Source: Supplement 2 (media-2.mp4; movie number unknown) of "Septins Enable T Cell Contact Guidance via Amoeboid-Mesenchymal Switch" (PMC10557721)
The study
The authors ask how the septin, actomyosin and microtubule systems shape lymphocyte migration and the response to adhesive cues. They use mainly human CD4+ T cells, and drugs including UR214-9 (septin GTPase inhibitor), blebbistatin (actomyosin contractility) and Dynapyrazole A (dynein).

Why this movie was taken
No purpose is stated. It shows live fluorescence of a cell with labelled collagen-1, unlike the captioned movies on flat ICAM1 lines or grids. The cell is probably a human T cell, but cell type, treatment and dyes are not given for this file. Large left panel: merged channels. Right column, top to bottom: F-actin (yellow), collagen-1 (magenta), nucleus (blue; looks cyan in the merge). The printed clock (hour:min:sec) runs from 00:00:00 to 00:14:43. Scale bar 10 µm. The frame interval is not stated.

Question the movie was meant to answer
Not stated; probably, how do cell shape, F-actin and the nucleus behave over time relative to the surrounding collagen-1?

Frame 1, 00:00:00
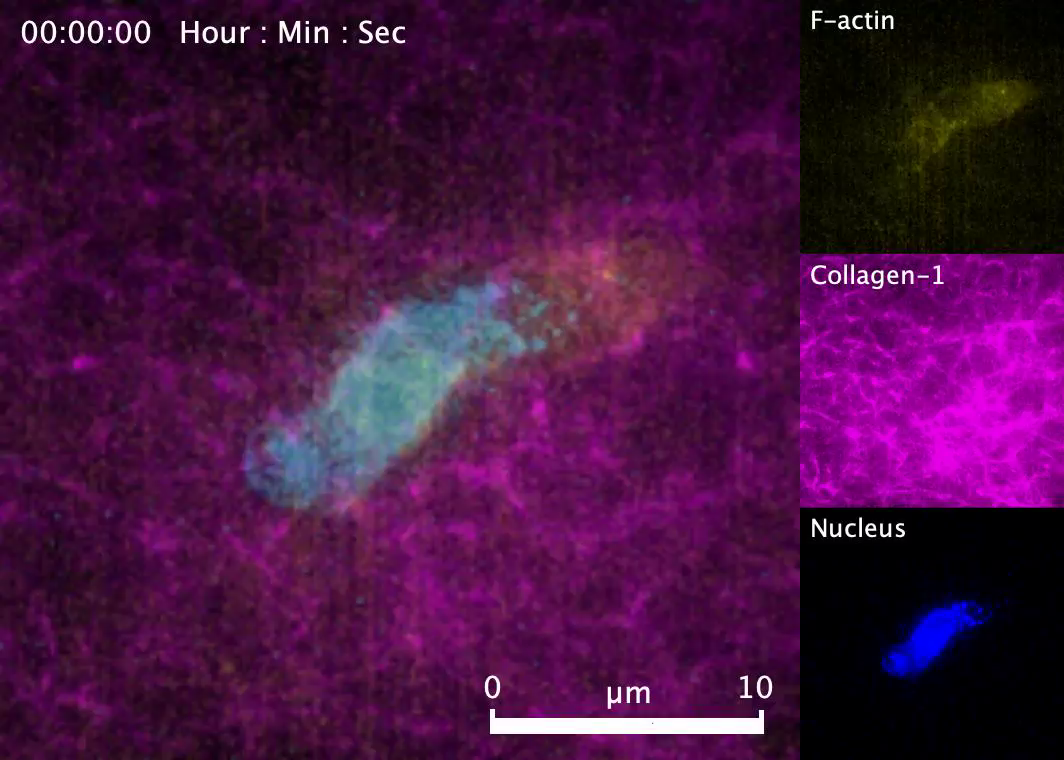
A single cell, probably a human T cell, sits within a meshwork of collagen-1 fibres, which act as both foothold and obstacle. In such matrices, T cells generally move in an amoeboid way: actin polymerisation pushes protrusions into gaps, actomyosin squeezes the rear and cortex, and septins are thought to help the cortex hold shape where it is indented. The nucleus is the largest and stiffest cargo, so narrow pores limit passage. The recording can test how actin and nucleus reshape together against the fibres; whether a drug is present is not stated.

The cell is already polarised and elongated, about 18 µm long, rather than round like a resting lymphocyte. Its nucleus is stretched over about 13 µm and narrows before a rounded lobe at one end, as if partly squeezed through a tight spot, though no collagen ring is resolved there. F-actin is strongest in the opposite, nucleus-free end, with one bright spot. Nuclear-dye puncta scatter into this region, probably dye in organelles rather than chromatin fragments. That end could be an actin-rich leading protrusion or a uropod, where T cells commonly keep organelles behind the nucleus. Only movement will tell which end leads.

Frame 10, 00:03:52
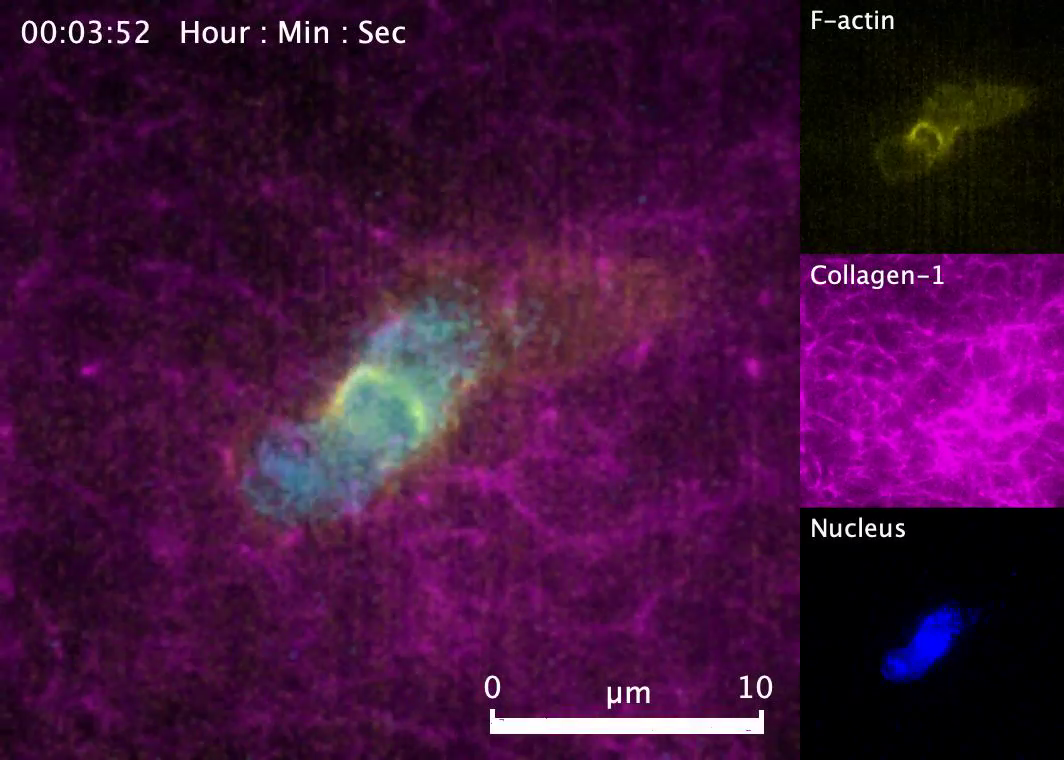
The cell reorganises its actin around the middle of the nucleus while hardly moving overall. F-actin, at first strongest in the nucleus-free end, forms an arc across the mid-nucleus by 00:00:46, brightens by 00:01:33, and by now curves into a partial ring just under 3 µm wide. The arc has stayed within about 0.4 µm of one place in the collagen while the nucleus shifts past it. This is probably cortical actin reinforced where the cell presses against, or squeezes through, a collagen pore; with myosin it could grip the nucleus. Perinuclear actin is an alternative: dendritic cells build F-actin around the nucleus inside narrow constrictions (PMC4796365). No matching collagen loop is resolved.

The nuclear lobe draws in by 1-1.5 µm until about 00:01:33, smoothing its waist, then pushes out by 1.5-2 µm. It moves into space the cell already holds: from 00:00:46 a faint, rounded F-actin rim lies about 2 µm beyond the lobe, and that gap has now narrowed to about 1 µm. Meanwhile the opposite nuclear end draws in by about 2 µm and its dye puncta thin out. This hints that the nucleus is moving toward the lobe, making the other end a possible uropod, but net advance is too small to decide.

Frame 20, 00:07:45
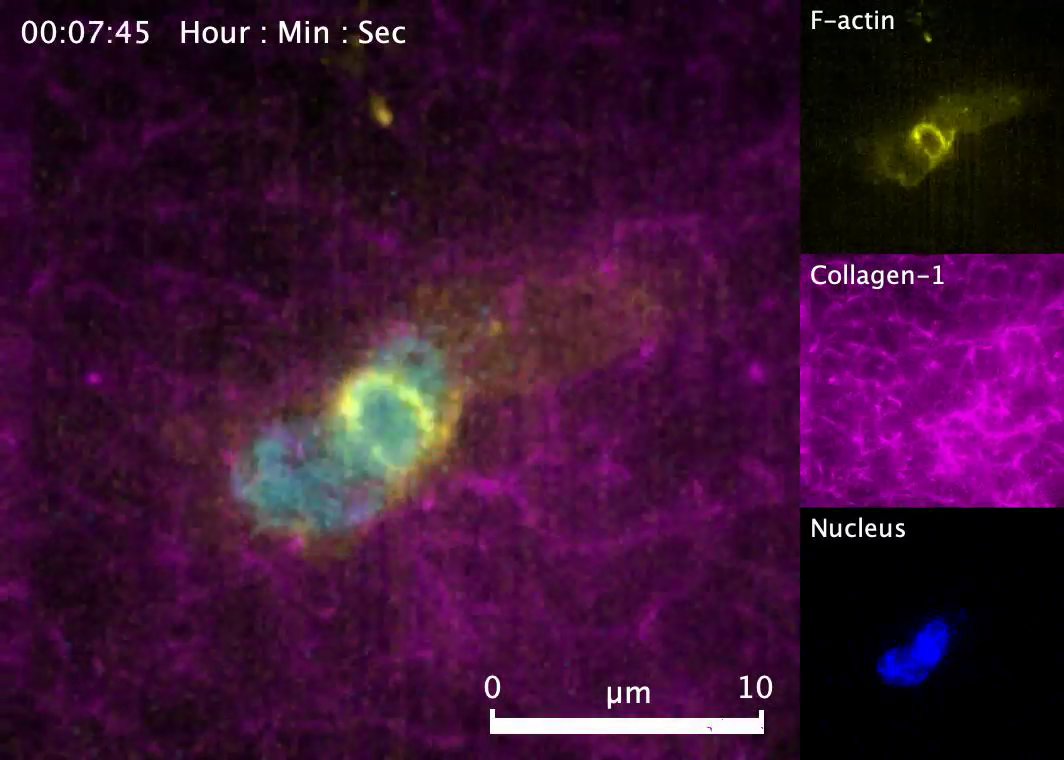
The cell all but closes its partial actin arc into a ring over the mid-nucleus, and nuclear material redistributes past it toward the lobe. The ring stays in place and about 3 µm across. F-actin fills most of its remaining gap by about 00:06:58, leaving the lobe-facing side faint, then brightens by 00:07:45, so the cell is reinforcing this site rather than measurably narrowing it.

The nuclear end nearest the tail draws in by about 2 µm, mostly by 00:05:25. The lobe broadens and advances by less than 1 µm, filling the space behind the F-actin rim. Meanwhile the tail's F-actin falls by about a quarter to 00:06:12, partly recovers by 00:07:45, and its dye puncta become sparse. The lobe may therefore lead, perhaps with rear contractility pushing the nucleus forward, but the tail tip has receded by less than about 1 µm.

The ring is seen nearly face-on although the nucleus lies lengthwise, which argues against a simple belt around its long axis. The nucleus may bend through depth at a pore, or cortical actin may surround a collagen indentation; no matching fibre is resolved.

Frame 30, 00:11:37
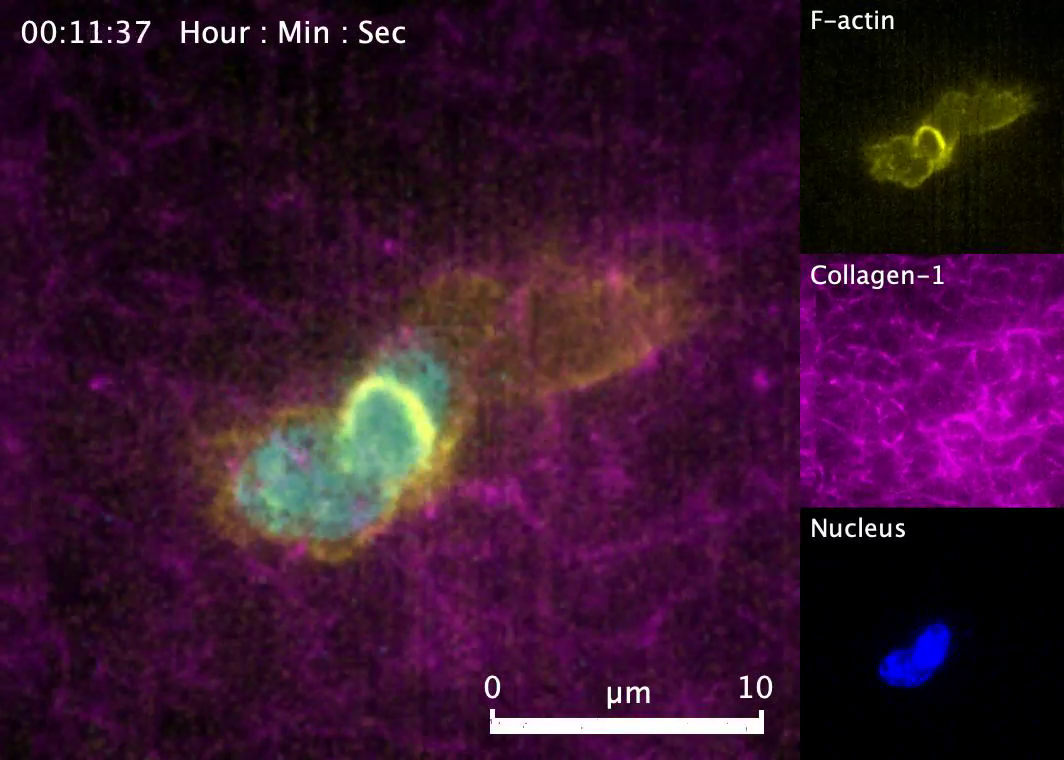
The cell stays held in place while its F-actin rises throughout its cortex. The nearly closed ring was short-lived: by 00:08:31 F-actin had faded on the lobe-facing side, leaving a bright arch on the tail side that persists in place. An open arch fits cortex pressed into a curved indentation, or a one-sided grip on the nucleus, better than a closing contractile belt.

The nucleus barely advances, its rear still extends behind the arch, and its cleft stays about 1 µm deep. A ragged F-actin fringe now reaches about 2-2.5 µm ahead of the lobe's leading edge, and less along its flanks, probably from new polymerisation pushing the membrane ahead of the stalled nucleus. A collagen fibre lies across the lobe, probably above or below it, and may be one of the obstacles.

The tail has not retracted. Its F-actin, which dipped earlier, rises by about 70% to 00:10:04-00:10:51, its outline sharpens, and it bulges beside the nucleus, notched where a collagen fibre crosses. This weakens my earlier reading of the tail as a contracting uropod: arch, fringe and tail gain F-actin together, which suggests a cell-wide rise in actin assembly rather than transfer from one end to the other.

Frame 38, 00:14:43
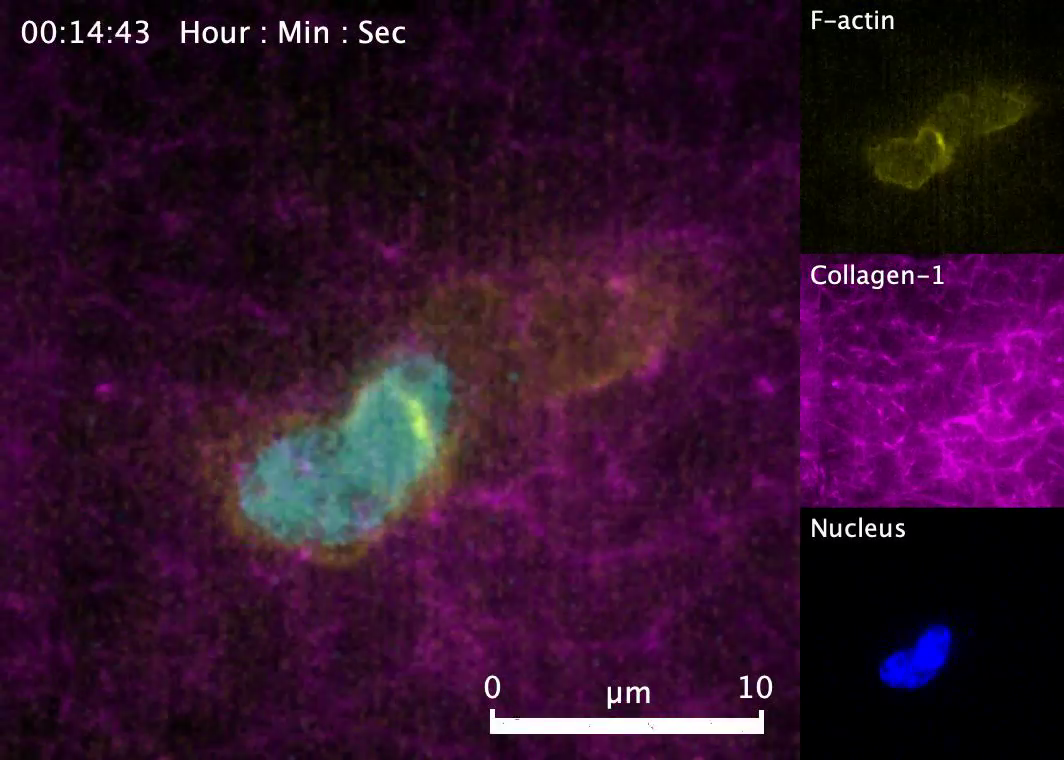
The cell takes apart most of its actin arch, yet the nucleus stays where it is. The limb beside the nuclear cleft and the crown fade nearly together, the limb slightly ahead, to roughly a third of their peak by about 00:13:10 and under a fifth now, leaving a streak about 2 µm long on the opposite flank at about half its peak. F-actin also dims across the whole cell, perhaps partly from bleaching, but that alone would not erase one limb and spare the other. Local disassembly or a shift in cortical contact with the matrix is more likely.

The nucleus neither springs forward nor slides back as the arch goes; its cleft only becomes slightly shallower. The arch was therefore probably not the only thing holding it, and nuclear stiffness, the collagen around it or weak propulsion could all contribute.

The F-actin fringe ahead of the lobe dims and draws in by only about half a micrometre, so the cell keeps this protrusion without extending it or filling it with nucleus. The tail also stays extended. Over nearly 15 minutes the cell has remodelled actin and nucleus without clear migration; whether a drug contributes is unknown.

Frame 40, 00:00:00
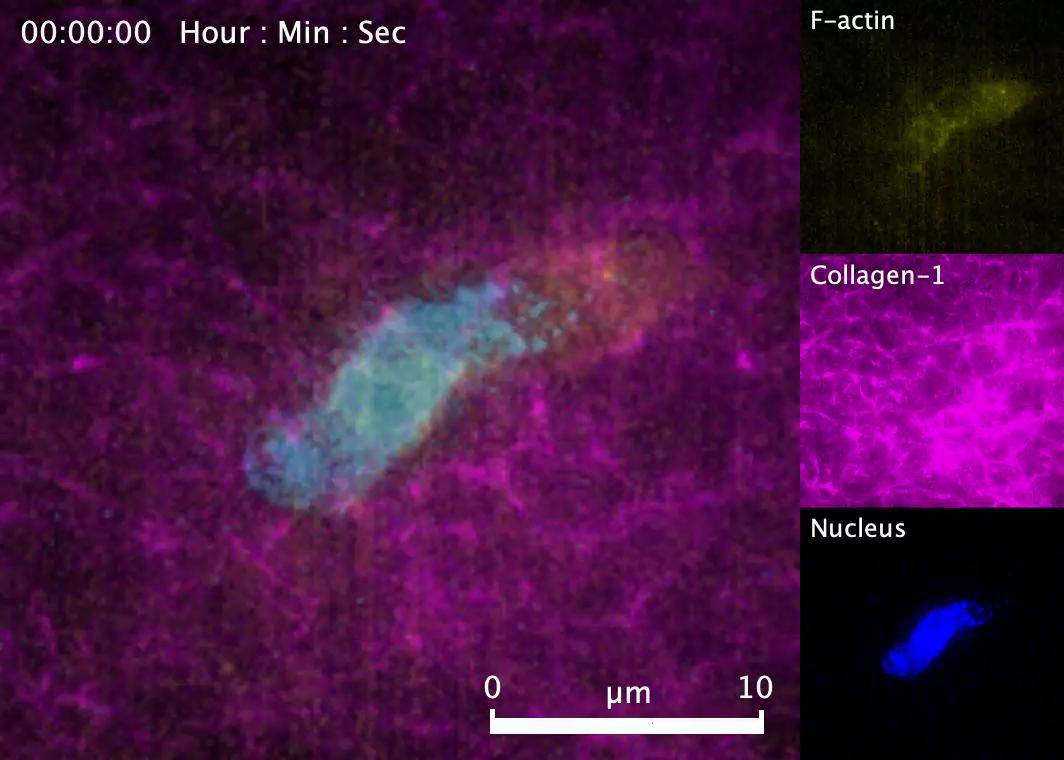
The movie has restarted: the clock is back at 00:00:00, so the apparent stretching of the nucleus and return of its dye puncta are not a recovery by the cell. The restart does let us compare the first state directly with the last.

Over the recording, the cell compacted its nucleus from roughly 12 µm to 9-10 µm, mainly by drawing in the tail-side end, while the lobe widened and advanced only about 1 µm. F-actin gained a defined cortex around the nucleus and lobe, while the tail ended with nearly as much as it began with, so actin was added there rather than simply moved from the tail. Probably the cell pulled or pushed its nuclear rear forward against a front that barely yielded, without retracting its tail.

One caution: the whole collagen network drifts steadily by about 1.2 µm, mostly across the cell's long axis. The matrix also loses a diffuse glow, but its fibres stay about as well resolved, so a focus change is not a good explanation for the shorter nucleus or the lost puncta. Slow movement in depth could still contribute.

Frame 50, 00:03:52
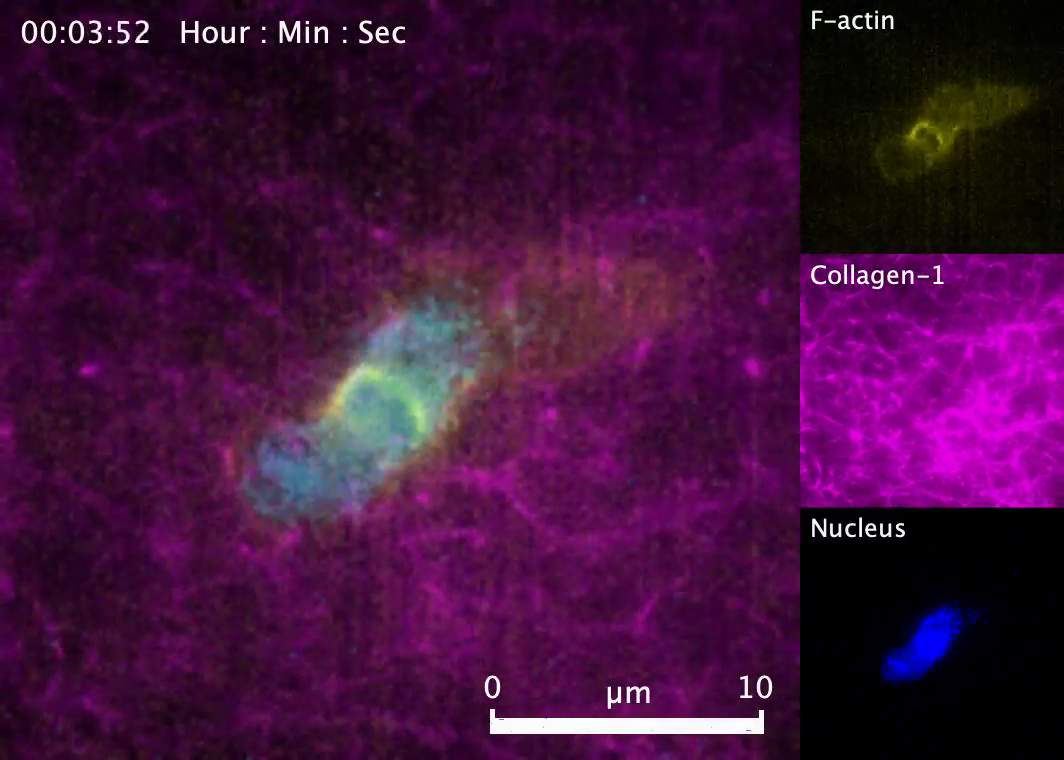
This is the same episode replayed, so it is not a second round of actin assembly, but its order now reads more clearly. The cell already has a thin F-actin arc across the nucleus and a faint rim ahead of the lobe by 00:00:46. Both were barely visible in the first frame, although the collagen is equally sharp in the two, so they probably assembled in under a minute rather than coming into focus. The arc at first spans nearly the full nuclear width by joining the cortex along one flank, then brightens and curls in at that side by 00:03:52, with no measurable change in its radius. That suggests cortical actin being built around a local contact rather than a belt tightening.

The lobe draws in early, then pushes out mainly after 00:02:19, as the nuclear spur toward the tail recedes and the waist returns. Nearby collagen shifts only about 0.4 µm while the lobe moves more than 1 µm, so drift does not explain it. The nucleus is probably being reshaped by cortical contraction or pressure, but the arc's brightening could be a response to that deformation rather than its cause.

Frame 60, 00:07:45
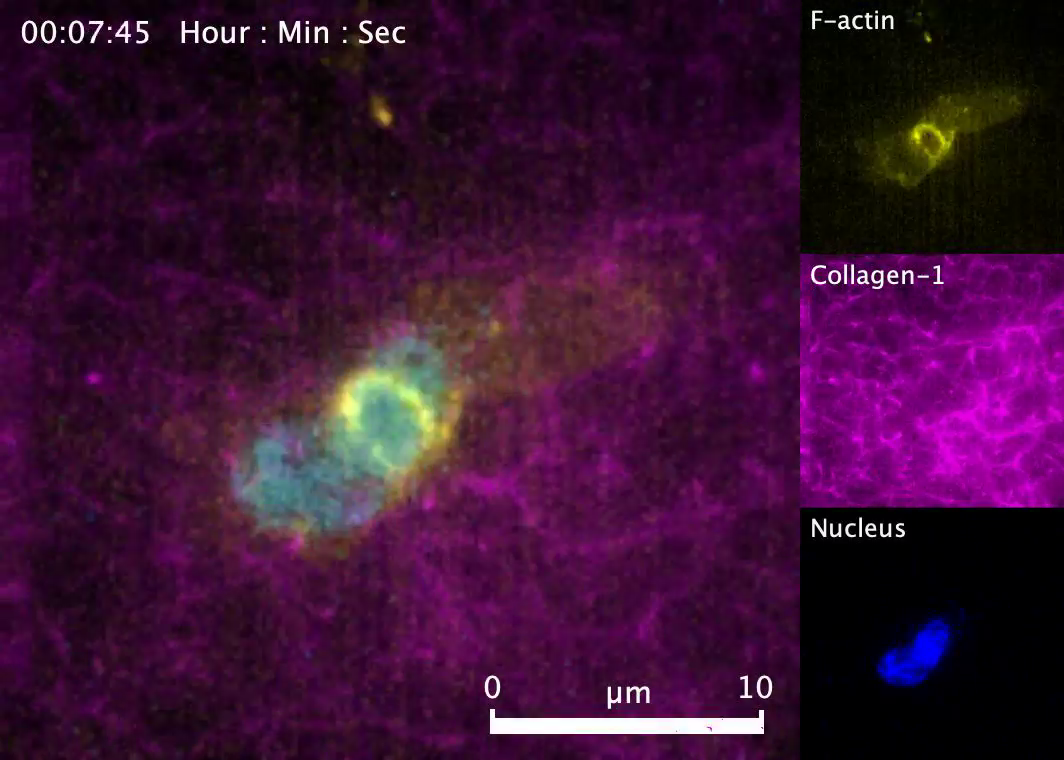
This is still the replay, and its order shows that the cell shifts its nucleus before it closes the actin ring. The nuclear rear draws in and the lobe widens, mostly by 00:05:25, while F-actin is still an open arch. The gap fills only around 00:06:58. Ring closure therefore cannot have driven the initial shift. Squeezing by the wider cortex is possible, and the ring probably forms as actin accumulates around an already deformed region.

A small F-actin patch appears at the lobe's edge at 00:06:12 and fades by 00:06:58, probably a brief burst of polymerisation or adhesion that was not stabilised.

The brightening at 00:07:45 is probably a real gain in F-actin: the collagen fibres stay as sharp as in the step before, although their diffuse glow drops. In the same step the nuclear rear slips back by about 0.6 µm, so a cap of nucleus again lies clearly beyond the ring. The cell is thus reinforcing the ring without holding the whole nucleus on its lobe side.

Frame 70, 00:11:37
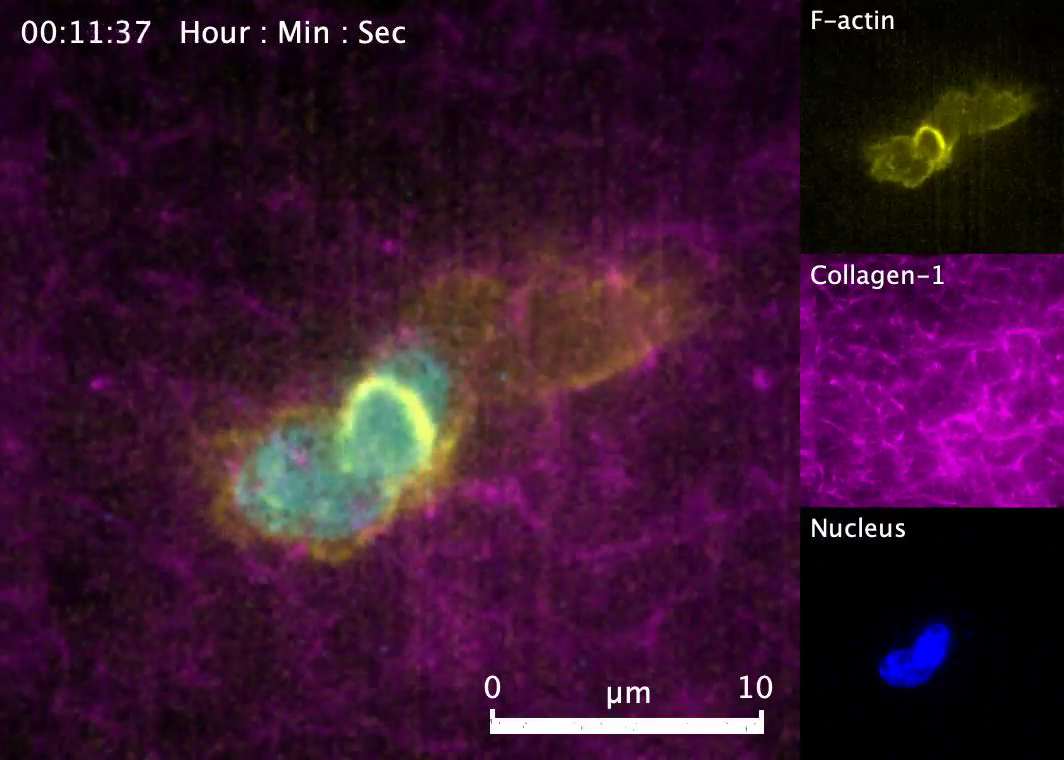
This is still the replay, and its order shows the cell dismantling one side of the actin ring while F-actin rises elsewhere. The lobe-facing side is lost by 00:08:31, while the remaining arch is strongest around 00:09:18-00:10:04 and then starts to dim, first on the side by the cleft. This local loss alongside a strong arch suggests selective turnover at one contact rather than a belt relaxing all round.

The F-actin fringe ahead of the lobe and the tail-edge cortex build over the next one to three minutes, as does a separate F-actin strand along the nuclear flank, which has largely faded by 00:11:37. The cortex is probably being renewed widely, yet the nucleus neither advances nor changes the depth of its cleft, so this actin is not producing net advance. Part of it may be pushing outward on the collagen: in dendritic cells, F-actin assembled at a compressed cell body pushes the surroundings apart (PMC12307229). No such fibre displacement is visible here.

The F-actin speck outside the cell moves several µm and leaves by about 00:09:18, so it is probably mobile debris or a cell fragment.

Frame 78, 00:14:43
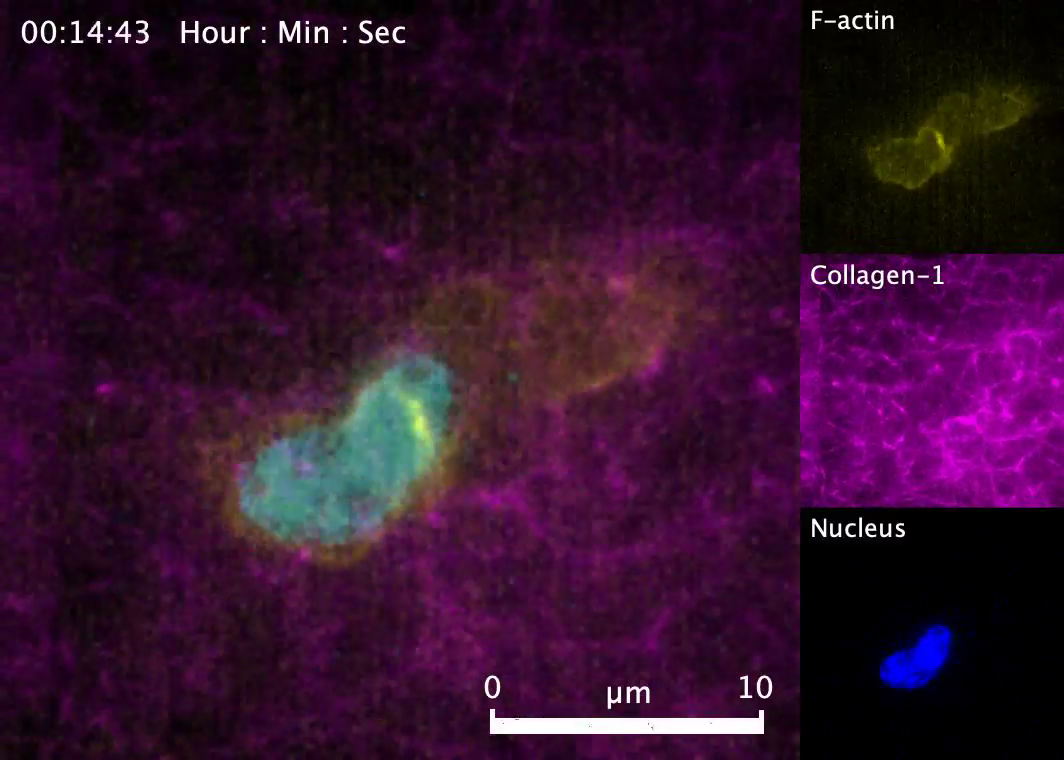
This is the end of the replay, and it shows the cell dismantling its arch progressively while the nuclear crease beneath it remains. F-actin is down to about half its peak on the cleft-side limb and crown by 00:12:24, and about a third by 00:13:10, the limb slightly ahead. Both are nearly gone by 00:14:43, leaving the flank streak as the last remnant. Such unequal loss fits local turnover, or cortex peeling away from a contact, better than bleaching alone, although dimming elsewhere in the cell may include some.

A narrow dip in the nuclear signal runs beneath the arch, dividing the main nuclear body from its tail-side cap. It is still there at 00:14:43, almost as deep as before; the boundary looks softer in the merged view mainly because less F-actin outlines it. The nucleus is therefore probably creased or folded at this place, and its crease does not need the full arch to persist within these few minutes. Only the outer cleft becomes slightly shallower, with little nuclear displacement.

